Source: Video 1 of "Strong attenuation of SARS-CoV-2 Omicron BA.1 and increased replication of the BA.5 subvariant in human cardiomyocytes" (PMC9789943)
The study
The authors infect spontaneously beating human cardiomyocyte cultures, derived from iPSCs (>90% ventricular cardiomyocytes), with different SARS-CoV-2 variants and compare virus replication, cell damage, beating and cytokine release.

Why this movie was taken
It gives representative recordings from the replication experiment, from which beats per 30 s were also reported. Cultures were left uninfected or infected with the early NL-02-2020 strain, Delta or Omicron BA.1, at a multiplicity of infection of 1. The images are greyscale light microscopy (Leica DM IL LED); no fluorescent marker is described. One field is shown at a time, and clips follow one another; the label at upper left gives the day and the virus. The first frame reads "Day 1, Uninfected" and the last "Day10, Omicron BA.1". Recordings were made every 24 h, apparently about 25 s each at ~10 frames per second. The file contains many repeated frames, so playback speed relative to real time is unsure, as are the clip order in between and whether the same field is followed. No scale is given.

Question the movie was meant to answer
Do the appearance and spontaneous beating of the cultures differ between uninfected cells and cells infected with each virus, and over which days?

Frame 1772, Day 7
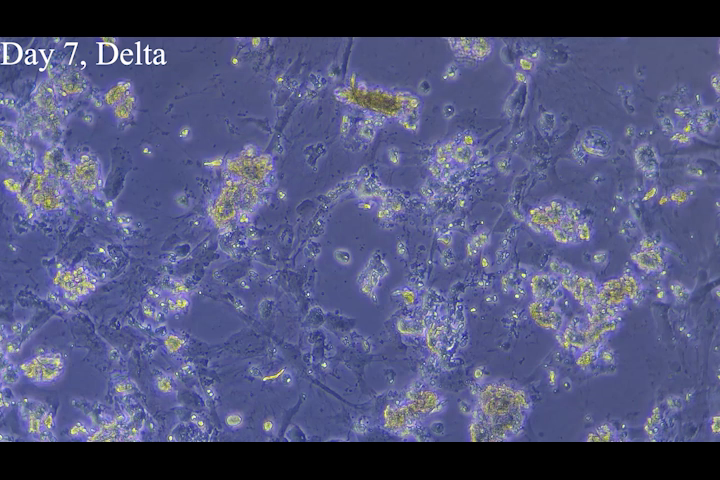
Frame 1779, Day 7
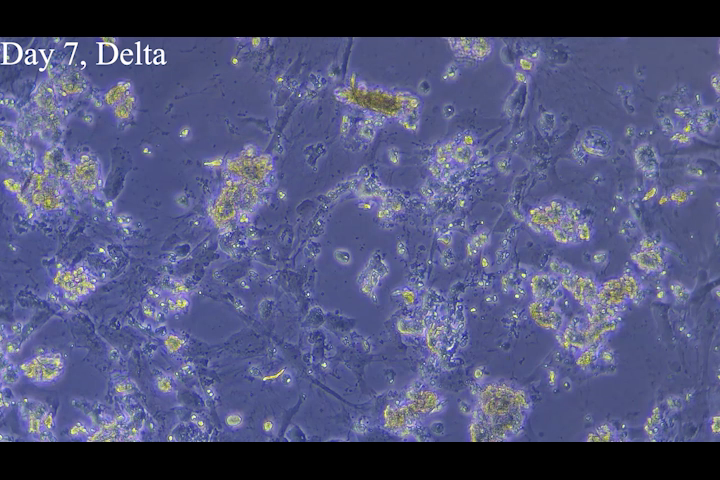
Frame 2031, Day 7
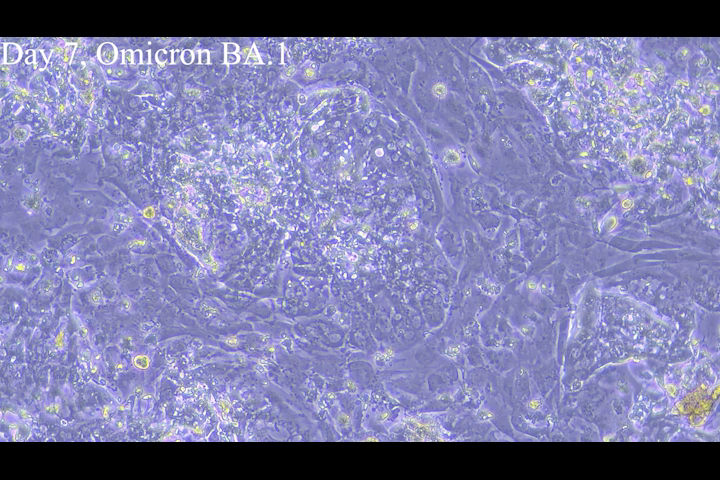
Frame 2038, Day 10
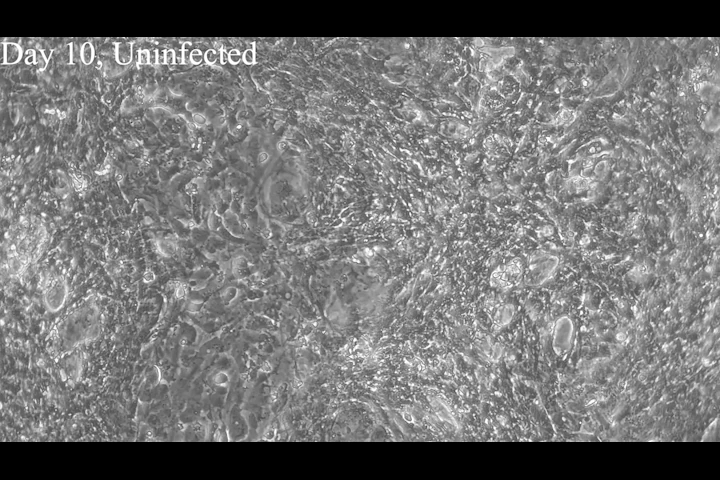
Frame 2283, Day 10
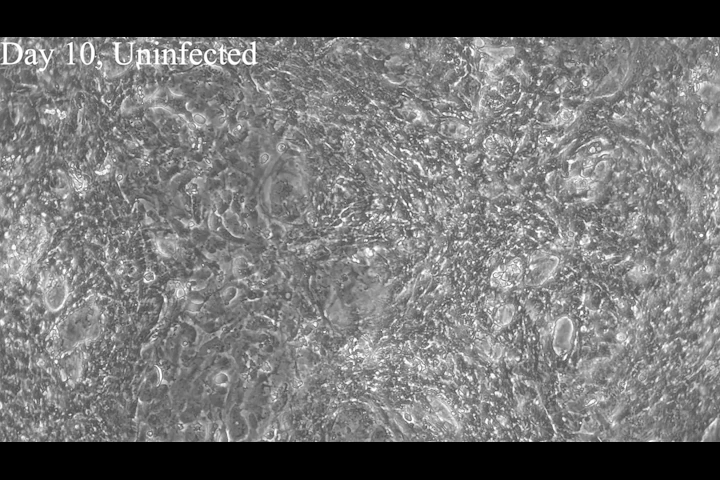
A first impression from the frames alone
Beating survives in a single mound while other mounds in the same infected field are silent. Seen: at day 7 only the central mound draws inward and relaxes, while comparably granular mounds near the edges and the flat layer between stay still. Seen: at day 1 the separate mounds of an Omicron field kept a shared rhythm across nearly motionless cells. Inference: infection may break up the functional network before it removes the tissue, leaving an isolated pacemaking island. Causes could be cardiomyocyte death in the other mounds, loss of conduction through the thin layer, or failed contraction with preserved electrical activity. The two fields are unmatched, so uneven composition is a real alternative.

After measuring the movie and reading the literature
Infected heart-cell mounds beat unevenly, not alone
In one field filmed seven days after Omicron BA.1 infection, one large mound of heart cells does nearly all the visible beating, but at least two neighbouring mounds that look silent in stills shorten weakly at some of the same moments, so the big mound is dominant rather than alone.

What could not be tested comes first. This is one field in one 25 s clip, with frames 0.6 s apart; no electrical record, staining or earlier view exists. Cause and mechanism are therefore inference.

In this day-7 Omicron BA.1 field the culture no longer beats as a sheet. One large central mound shortens six times, pulling its edges inward by a few pixels, without movement of the whole image. Six in 25 s is slightly above the roughly six per 30 s in Fig. 1d. Intervals lengthen unevenly from 2.4 to 6.6 s. So far the first reader was right.

The other mounds are not all silent. The upper-right mound moves at three of six central beats, and the lower-right clearly at one and weakly at another. Their cores shorten locally, by many times the background, in just those frames, and raw frame differences agree. One measure first went the other way: the whole upper-right window stretches on balance, because a stretched rim surrounds its core. Two more mounds, bottom and bottom-left, vary from beat to beat more than passive pull allows, but their motion is too small to call. Top-left shows no shortening. Flat cells follow the centre at a constant ratio, as passive cells should.

The side twitches fall only in central-beat frames, three of three for the upper-right mound, which independent timing would rarely give. An isolated pacemaking island is therefore unlikely. Mounds of unequal strength sharing a rhythm is the better reading. But most side beats are not seen, and whether they are dropped or merely late is open; residual motion after beats does not decide it, because a control area shows the same.

Controls are supportive, not decisive. All five uninfected clips in which I counted blocks move over most of the field, and no clip of the second movie shows a single dominant mound. Day-7 NL-02-2020 and Delta and day-10 BA.1 show no block above 0.3 px. The day-1 BA.1 field has six of six patches on one rhythm across quiet corridors. Uneven composition of this one field remains possible.

The source reports beats per culture and mentions locally clustered beating for other strains; supplementary figure images could not be opened. PMC8791272 already mapped uneven beating in infected fields. What remains new is the timing between mounds in one field. The same clip at 10 frames per second would separate delay from dropped beats.

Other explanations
1. Beat-to-beat conduction failure into the side mounds, about 20%. For: top-right absent at 3 of 6, bottom-right at 4 of 6 central beats; bottom-right also lacks a residual after 1795 and 1885 (0.03, 0.01). Against: a short or delayed twitch can fall between samples; top-right has ambiguous tails after 1885 and 1933.

2. Isolated pacemaking island (first reader), about 3%. Against: at least 2 of 5 side mounds shorten, in central-beat frames. Only top-left lacks any sign of shortening.

3. Uneven seeding or composition rather than infection, about 10%; can coexist with the best reading. For: n=1 field, no earlier view; quiet corridors also occur in uninfected fields. Against: 0 of 5 uninfected clips in which blocks were counted show one dominant mound (142-160 of 162 blocks >0.3 px).

4. Drift, codec or pull, about 2% for top-right and bottom-right: shift <=0.05 px, upper gap about 0.05 px, local core shortening. Pull does explain the flat areas (constant 0.86-1.11 of the centre).

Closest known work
Nearest opened: PMC8791272, SARS-CoV-2-infected hiPSC cardiomyocytes counted on a 5x5 grid at 48 h. Controls beat together over the field; infection lowers beating in some regions and leaves it near normal in others; with interleukins 9 of 25 squares do not beat. Same: uneven beating within an infected field. Left as new: one BA.1 day-7 field, with timing between mounds.

PMC9789943 (source, opened): locally clustered beating in other strains after recovery.
PMC9994677 (opened passages): irregular beating of spike-induced syncytia, no spread between mounds.
PMC10717444 (opened passages): conduction-related proteins lowered in COVID-19 hearts; no beating map in passages.
PMC8610601 (opened passages): spike-driven fusion; no beating map in passages.
PMC8697769 (opened passages): drug effect on beating rate, not spatial.
PMC5874259, PMC3904970, PMC10920281 (search openings only): general source-sink mismatch and myofibroblast effects on propagation.

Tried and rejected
Dense flow returned no output twice. Its replacement recovered a synthetic (0.5, -1.0) px shift as (0.63, -1.13), an overestimate of 13-26%. Skipped frames could not be recovered. Post-beat residuals do not settle delay: the control area shows the same. Variance maps alone hid the side twitches. My first report called bottom and bottom-left possibly passive; the new ratio test speaks against that, without proving contraction. Whole-window divergence went against top-right contraction; the core measurement and map show a shortening core with a stretched rim. Missed central beats seem unlikely, since relaxation runs on without a reset.

